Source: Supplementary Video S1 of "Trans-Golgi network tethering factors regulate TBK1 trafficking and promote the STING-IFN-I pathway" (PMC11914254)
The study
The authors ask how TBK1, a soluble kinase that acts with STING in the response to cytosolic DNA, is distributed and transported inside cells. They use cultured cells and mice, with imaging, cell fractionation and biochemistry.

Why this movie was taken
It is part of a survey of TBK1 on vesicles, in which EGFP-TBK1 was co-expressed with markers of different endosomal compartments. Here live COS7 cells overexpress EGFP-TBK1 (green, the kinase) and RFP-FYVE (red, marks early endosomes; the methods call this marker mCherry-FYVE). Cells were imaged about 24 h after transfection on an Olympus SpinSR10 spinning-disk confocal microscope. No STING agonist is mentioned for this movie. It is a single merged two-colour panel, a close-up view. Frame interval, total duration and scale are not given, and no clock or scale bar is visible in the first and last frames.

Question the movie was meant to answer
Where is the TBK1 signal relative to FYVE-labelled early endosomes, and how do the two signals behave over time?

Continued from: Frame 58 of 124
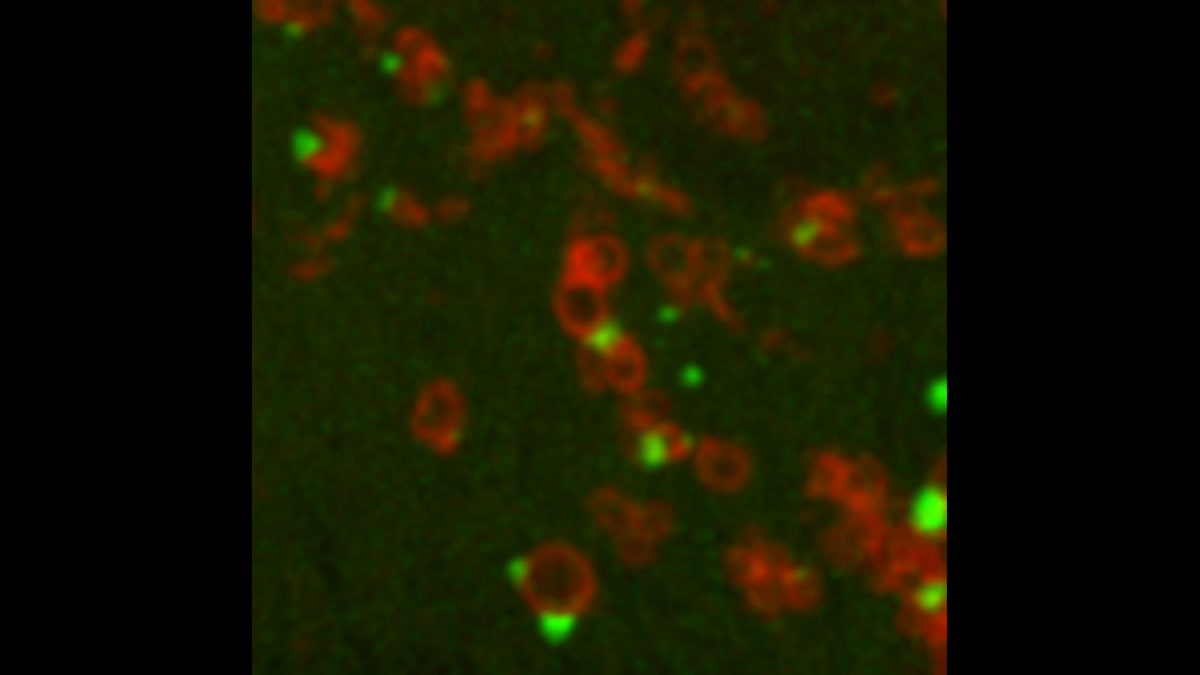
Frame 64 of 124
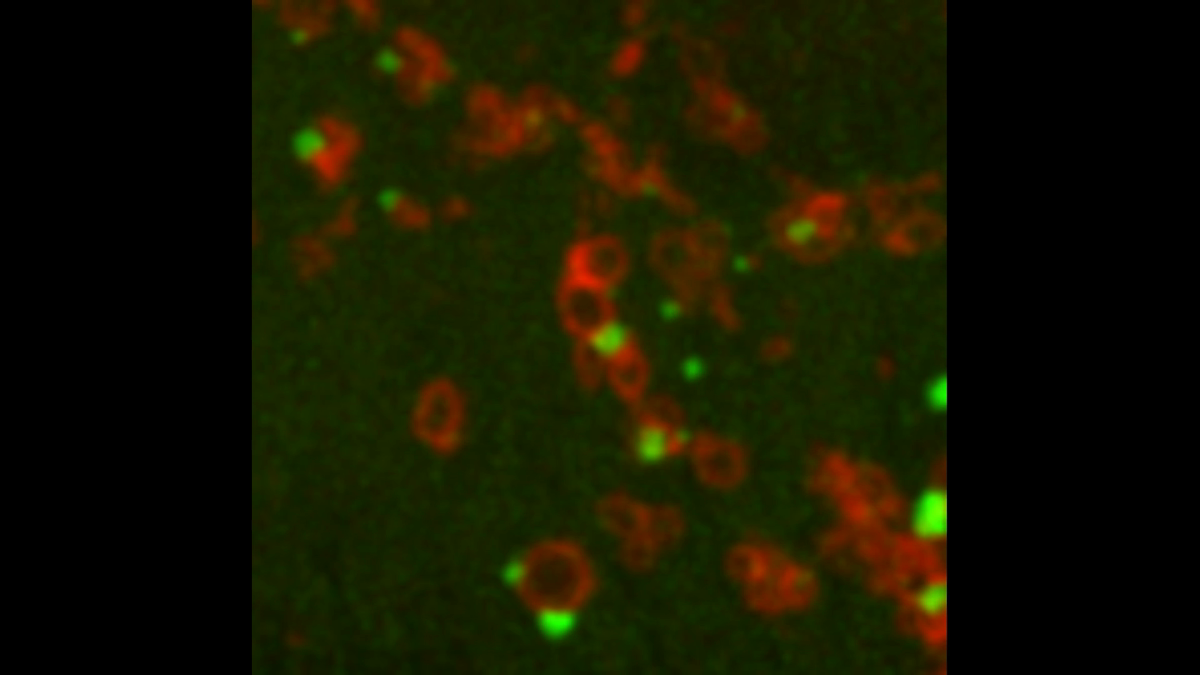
The early endosomes shift and reshape, and most TBK1 puncta go with them, all in one recorded step. At the bottom of the chain, the TBK1-bearing endosome, its neighbour and the small faint TBK1 punctum between them all move slightly the same way, so this newer junction survives one more time point. The older junctional punctum moves with the endosome above it while the one below lengthens. The nearby free puncta also shift, so this adds only modest support for tethering. On the large endosome, the smaller punctum slides by about ten degrees along the rim without moving away from it, so its attachment may be mobile over the membrane; a slight turn of the endosome could contribute.

The FYVE tubule in the upper centre becomes irregular and gains a side branch, probably as pulling and tension change. The faint network's arm seems to detach, although a thin link could be out of focus.

The free punctum that overlapped a faint FYVE signal is probably the compact one now beside a tiny FYVE spot, so that contact may be more than a passing one.

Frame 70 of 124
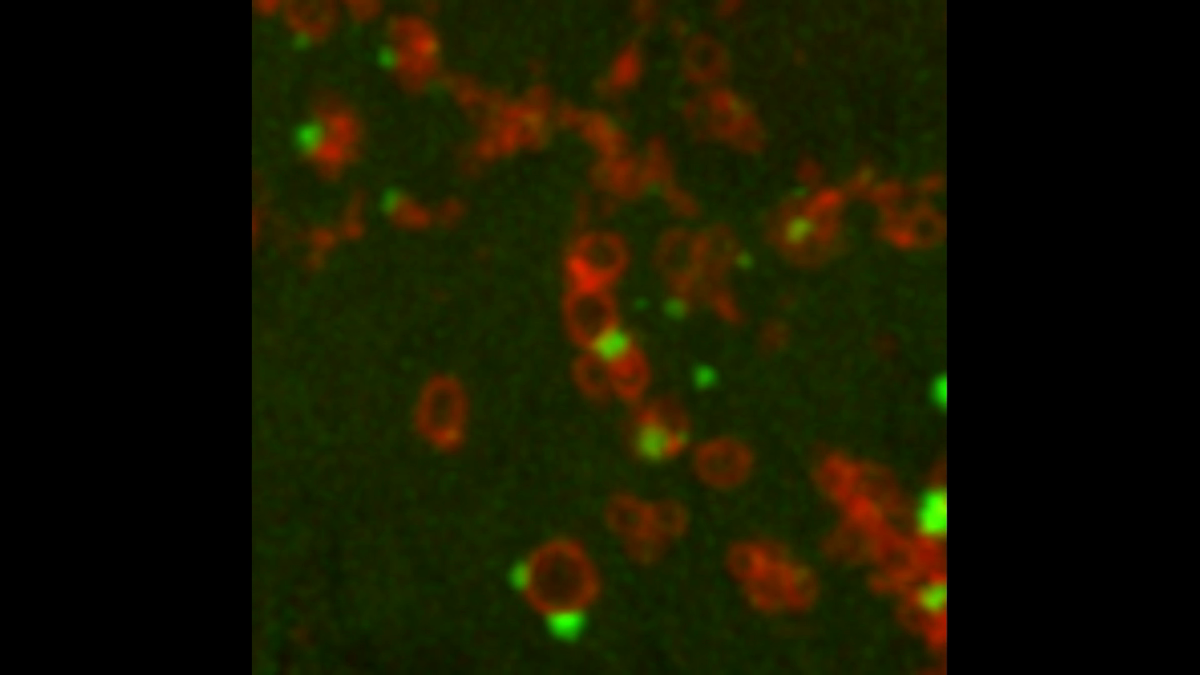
The early endosomes connect up in some places and separate in others, all in one recorded step, while most TBK1 puncta stay with their partners. A FYVE-positive strand now reaches from the upper-left TBK1-bearing endosome toward the central network, and another spans the two right-hand clusters. These are probably motor-drawn tubules, but touching membranes need not have fused.

The large endosome shifts sideways with both TBK1 puncta. A smaller sideways shift of the isolated endosome makes local drift a partial alternative to tethering. In the chain, the endosome beside the lower junction partner rounds up, so the junctional punctum now sits where three endosomes meet.

At the bottom of the chain, a gap opens between the TBK1-bearing endosome and its rounder neighbour. The small TBK1 punctum stays with the TBK1-bearing endosome, so this junction is less lasting than the older one. The tiny FYVE spot beside the isolated free punctum is no longer separate, but FYVE signal now coincides with the punctum itself, so the spot has probably moved onto it or lies above or below it. The free punctum beside the lower chain travels farther than the endosomes next to it, without FYVE membrane.

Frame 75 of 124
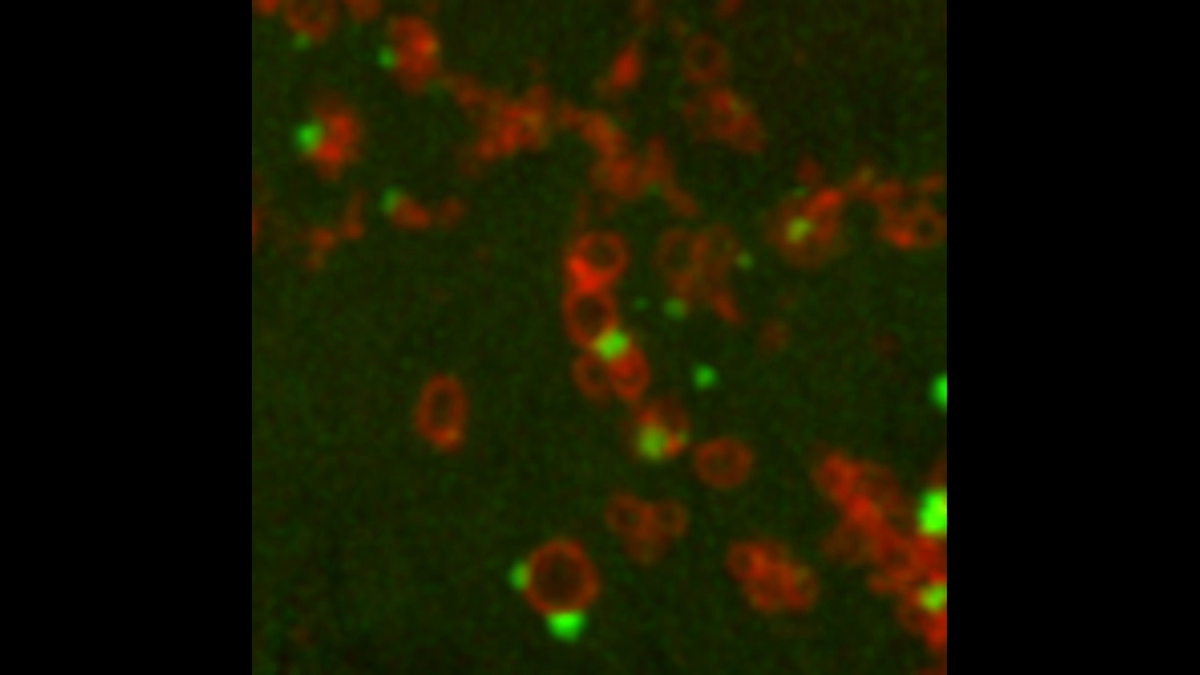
The TBK1 puncta and early endosomes show no change over this interval: every FYVE outline, every TBK1 punctum and the grain of the diffuse cytosolic TBK1 are the same as before. As in the earlier static stretches, this is almost certainly one recorded time point shown again, not a pause in endosome traffic.

The contacts on the large endosome's rim and where three endosomes meet in the chain therefore gain no support as tethers. It also stays open whether the new FYVE strands, from the upper-left TBK1-bearing endosome and between the right-hand clusters, are continuous membrane or only touching endosomes; joint movement or a clean break at the next real time point would help decide. At the bottom of the chain, the small faint TBK1 punctum remains on the TBK1-bearing endosome's side of the gap, but whether it is attached there is untested until that endosome moves again.

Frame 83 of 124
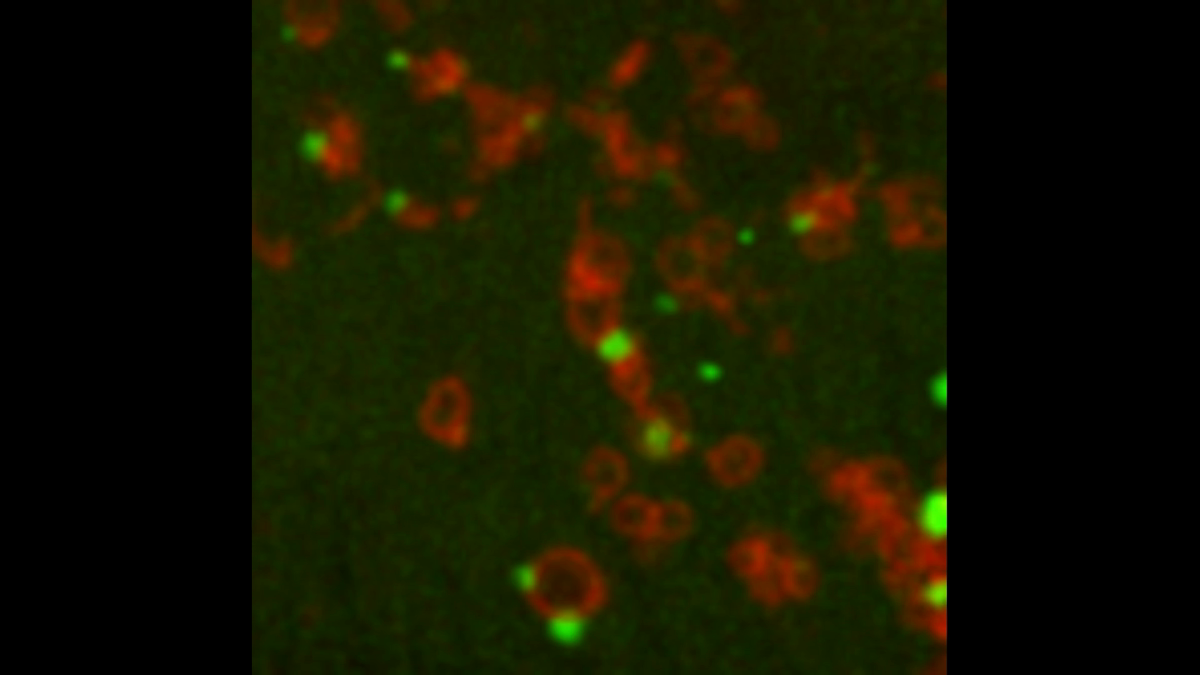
One early endosome leaves the central chain, and the junctional TBK1 punctum stays behind with the other two. In the first recorded step the TBK1-free endosome beside the junction disappears and a similar ring appears below the chain, about one and a half large-endosome diameters away, remaining there in the second. It is probably the same endosome, carried by a motor. TBK1 therefore holds some contacts more firmly than others, or that neighbour was never attached. The lower junction partner then stretches to meet the TBK1-bearing endosome below, whose small faint punctum stays with it as the gap beside it widens.

The upper-left endosome moves toward the central network as the strand between them shortens, suggesting a pulling link. Its TBK1 punctum lags at the trailing edge, so that attachment looks loose. The strand between the right-hand clusters has parted by the second step, while the far-left FYVE membrane lengthens, then separates into two pieces. The large endosome keeps both puncta.

The isolated free punctum loses its FYVE overlap in the first step, when a FYVE spot lies apart from it, and travels on without FYVE membrane in the second. That contact was therefore temporary.

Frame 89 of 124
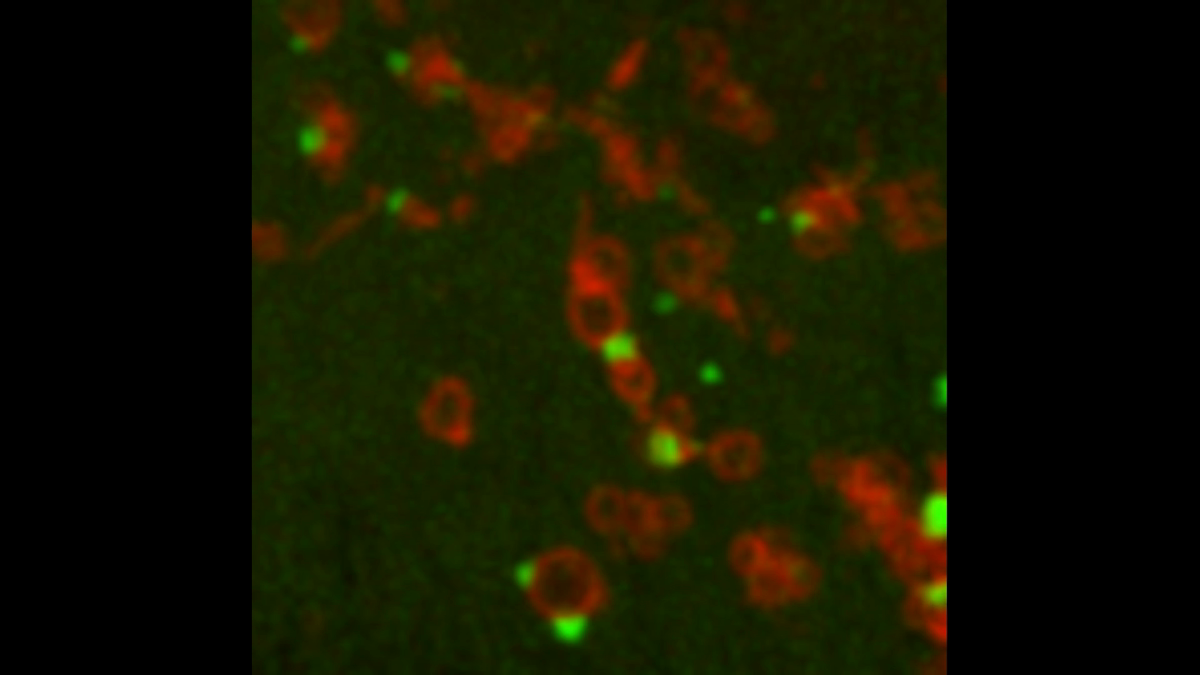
The early endosomes reorganise their contacts in one recorded step, and TBK1 again stays at contact sites. At the bottom of the chain, the gap between the TBK1-bearing endosome and its neighbour narrows to almost nothing, as a tapered FYVE projection tipped with the small faint TBK1 punctum points at that neighbour. This contact may therefore break and re-form, with TBK1 kept on one partner; no fusion is visible. The brighter TBK1 there could reflect focus or clustering.

The TBK1-free endosome that probably left the chain now joins two other small endosomes, so TBK1 is not needed for endosomes to gather. The upper-left endosome moves back against its lagging TBK1 punctum, which suggests a flexible tether rather than detachment, and weak TBK1 signal appears on its opposite side. The far-left FYVE strand lengthens toward the detached piece. The most isolated free punctum approaches the right-hand cluster without touching it, while the large endosome keeps both puncta.

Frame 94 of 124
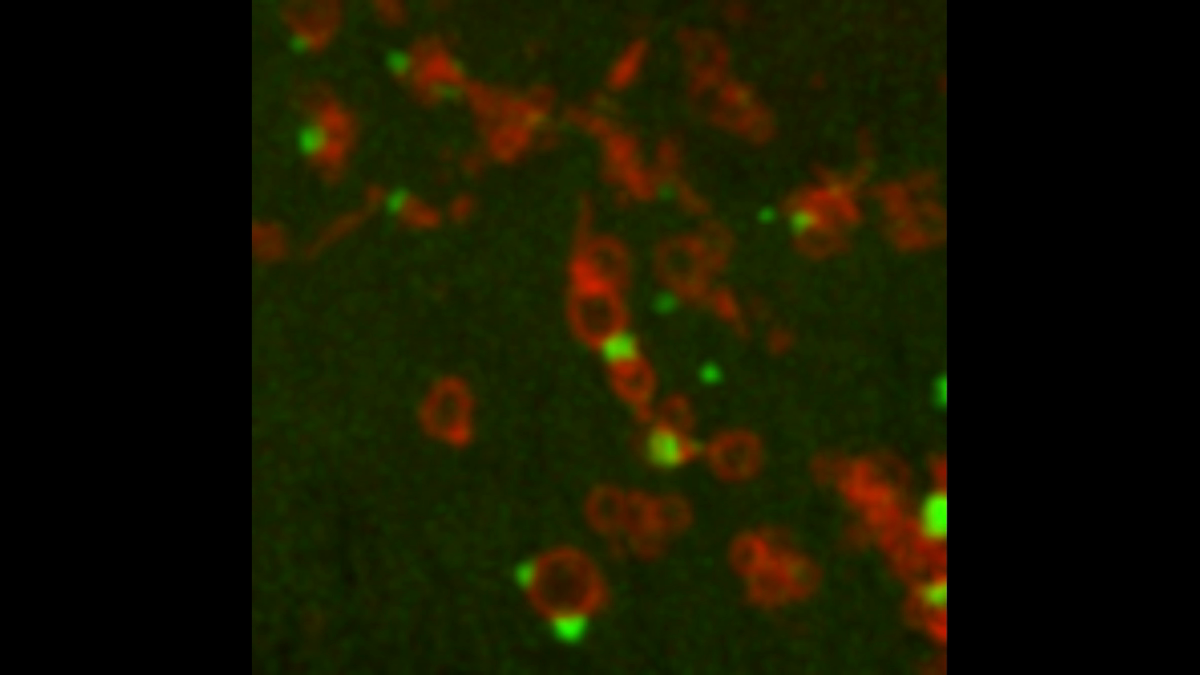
The TBK1 puncta and early endosomes show no change over this interval. Every FYVE outline, every TBK1 punctum and the grain of the diffuse cytosolic TBK1 match the previous image, so this is again almost certainly one recorded time point shown repeatedly, not a pause in endosome traffic.

The contacts therefore gain no support as tethers. At the bottom of the chain, it remains untested whether the FYVE projection tipped with the small TBK1 punctum will bind the neighbouring endosome, and whether the brighter TBK1 beside it reflects real accumulation or only focus. It is also still open whether the upper-left endosome is flexibly held by its TBK1 punctum, and whether the isolated free punctum will dock on the right-hand cluster or pass it by. Each needs the next real time point, when these membranes can move together or part.

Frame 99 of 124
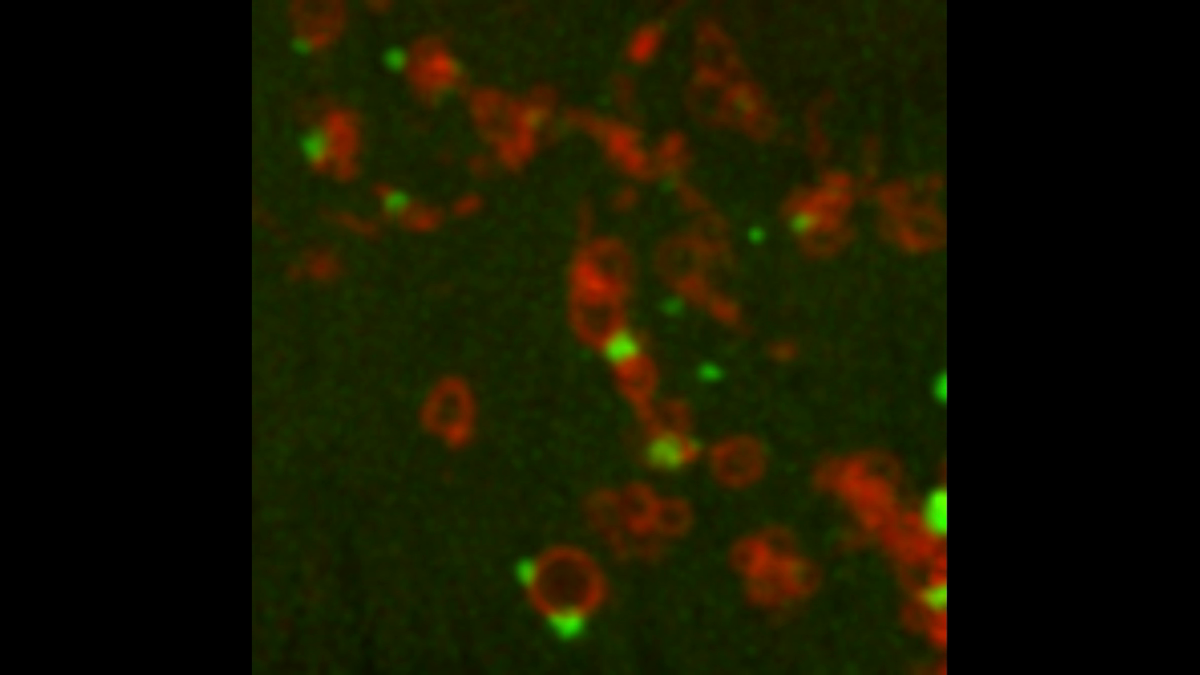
The early endosomes loosen several recent contacts in one recorded step, while TBK1 keeps its long-standing positions. At the bottom of the chain, the FYVE projection tipped with the small TBK1 punctum fails to hold the neighbouring endosome, and the narrow gap widens slightly. The brighter TBK1 beside it dims again, so its earlier rise more likely reflected focus or a passing cluster than lasting accumulation.

The most isolated free punctum moves away from the right-hand cluster, so its approach did not become docking. The upper-left endosome becomes more compact as the strand toward the central network thins or parts; its TBK1 punctum again sits slightly apart, consistent with a loose tether.

The far-left FYVE strand breaks up or partly leaves focus: a short piece remains near the TBK1-bearing endosome, and a separate FYVE structure lies farther out, without TBK1. The TBK1 punctum at the strand's origin stays, as do the junctional punctum and both puncta on the large endosome, which becomes rounder.

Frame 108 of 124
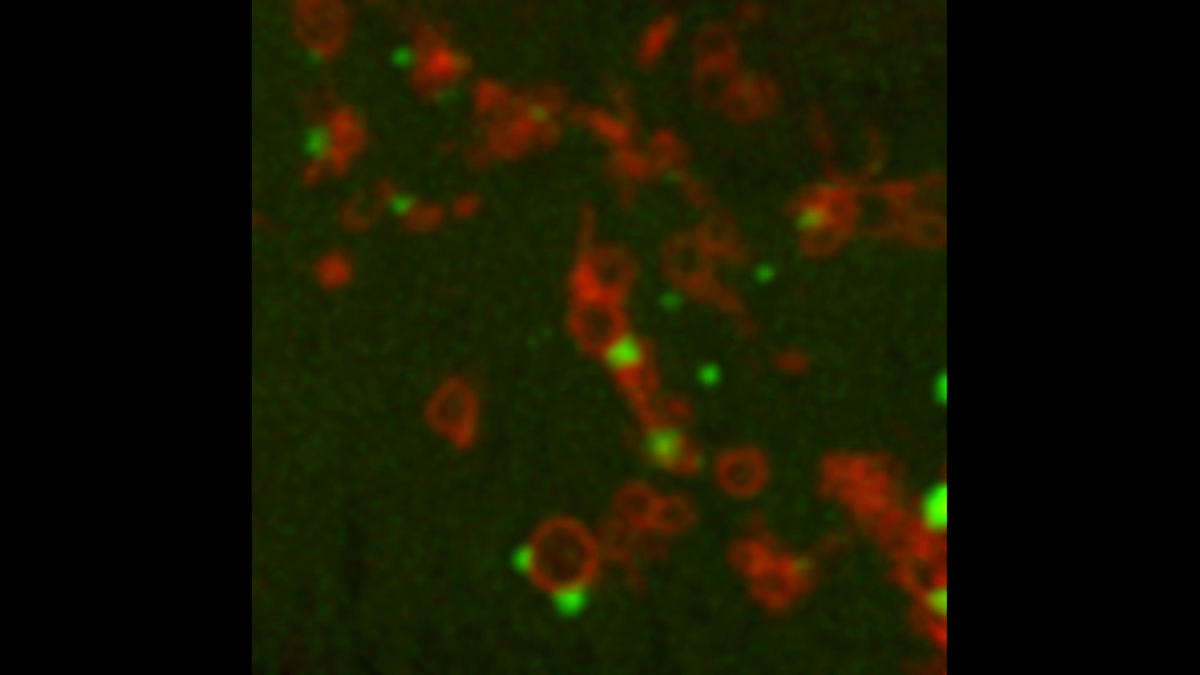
The large early endosome makes its longest move so far and carries both TBK1 puncta with it. Over two recorded steps it shifts by nearly half its diameter toward the chain. The brighter punctum keeps pace throughout. The side punctum keeps pace in the first step, then hardly moves while the rim travels past it, so it slides by about twenty degrees around the endosome without losing contact; a slight rotation of the endosome may contribute, since the brighter punctum turns a little the same way. The isolated endosome hardly moves, and a faint neighbouring endosome travels the opposite way to lie beside the large one, so drift or bulk flow explains this poorly. This is the stronger test I wanted. It favours an attachment that holds TBK1 against the membrane but lets it move along the surface, with motors probably pulling the endosome. No TBK1 marks the new endosome contact.

At the bottom of the chain, the gap to the neighbouring endosome widens further, while the faint small punctum stays on its projection. The far-left FYVE strand curls into a loop, with TBK1 still at its origin. The most isolated free punctum travels past the faint network without docking, so TBK1 still moves independently too.

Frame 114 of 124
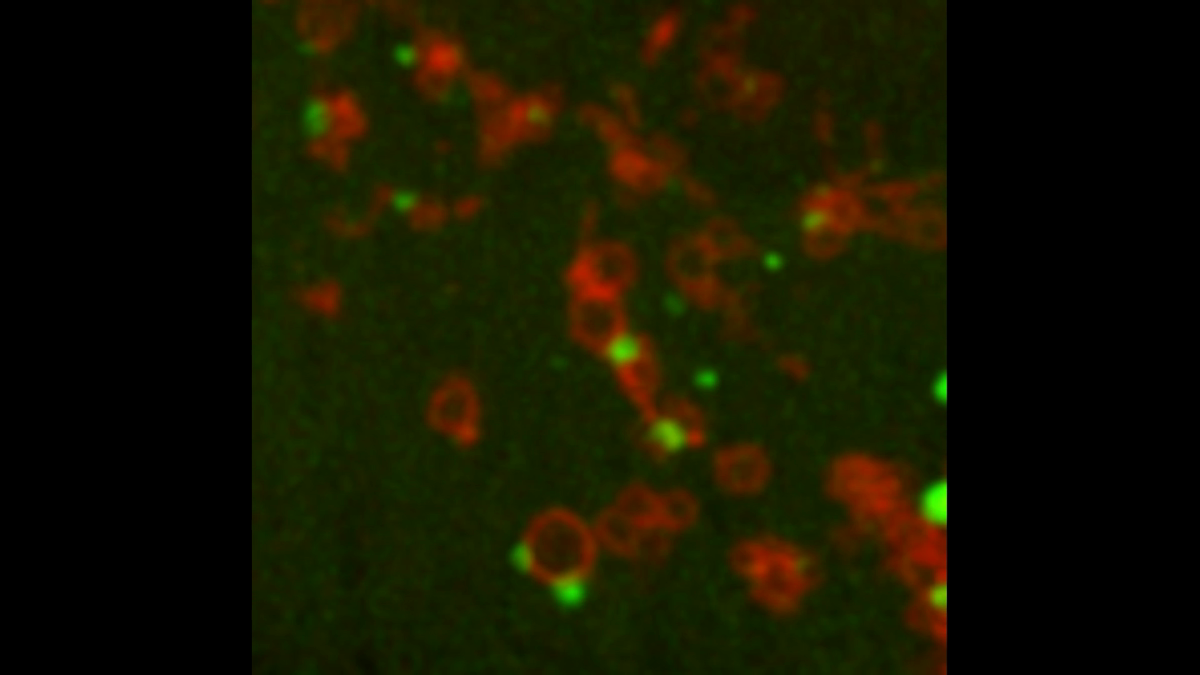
The TBK1-bearing endosome at the far left gives another good tethering test: in one recorded step it moves toward the upper part of the field, and its bright TBK1 punctum travels about as far in the same direction, elongating along the rim. The TBK1 punctum and endosome just below hardly move, and the small TBK1-free endosome beyond them moves the opposite way, so shared drift is unlikely. Motors probably pull these endosomes separately. The large endosome also shifts slightly; its brighter punctum keeps pace, while the side punctum stays in contact but slides a little farther around the rim.

At the bottom of the chain, the endosome rounds up, and its projection with the small faint punctum is no longer distinct, having retracted or left focus. The main TBK1 punctum there moves with the endosome and looks brighter and more compact, while the nearest free punctum shifts the opposite way. The junctional punctum persists.

The far-left FYVE loop opens into a curved strand, so it had not sealed into a ring; TBK1 remains at its origin. The most isolated free punctum moves on without FYVE membrane.

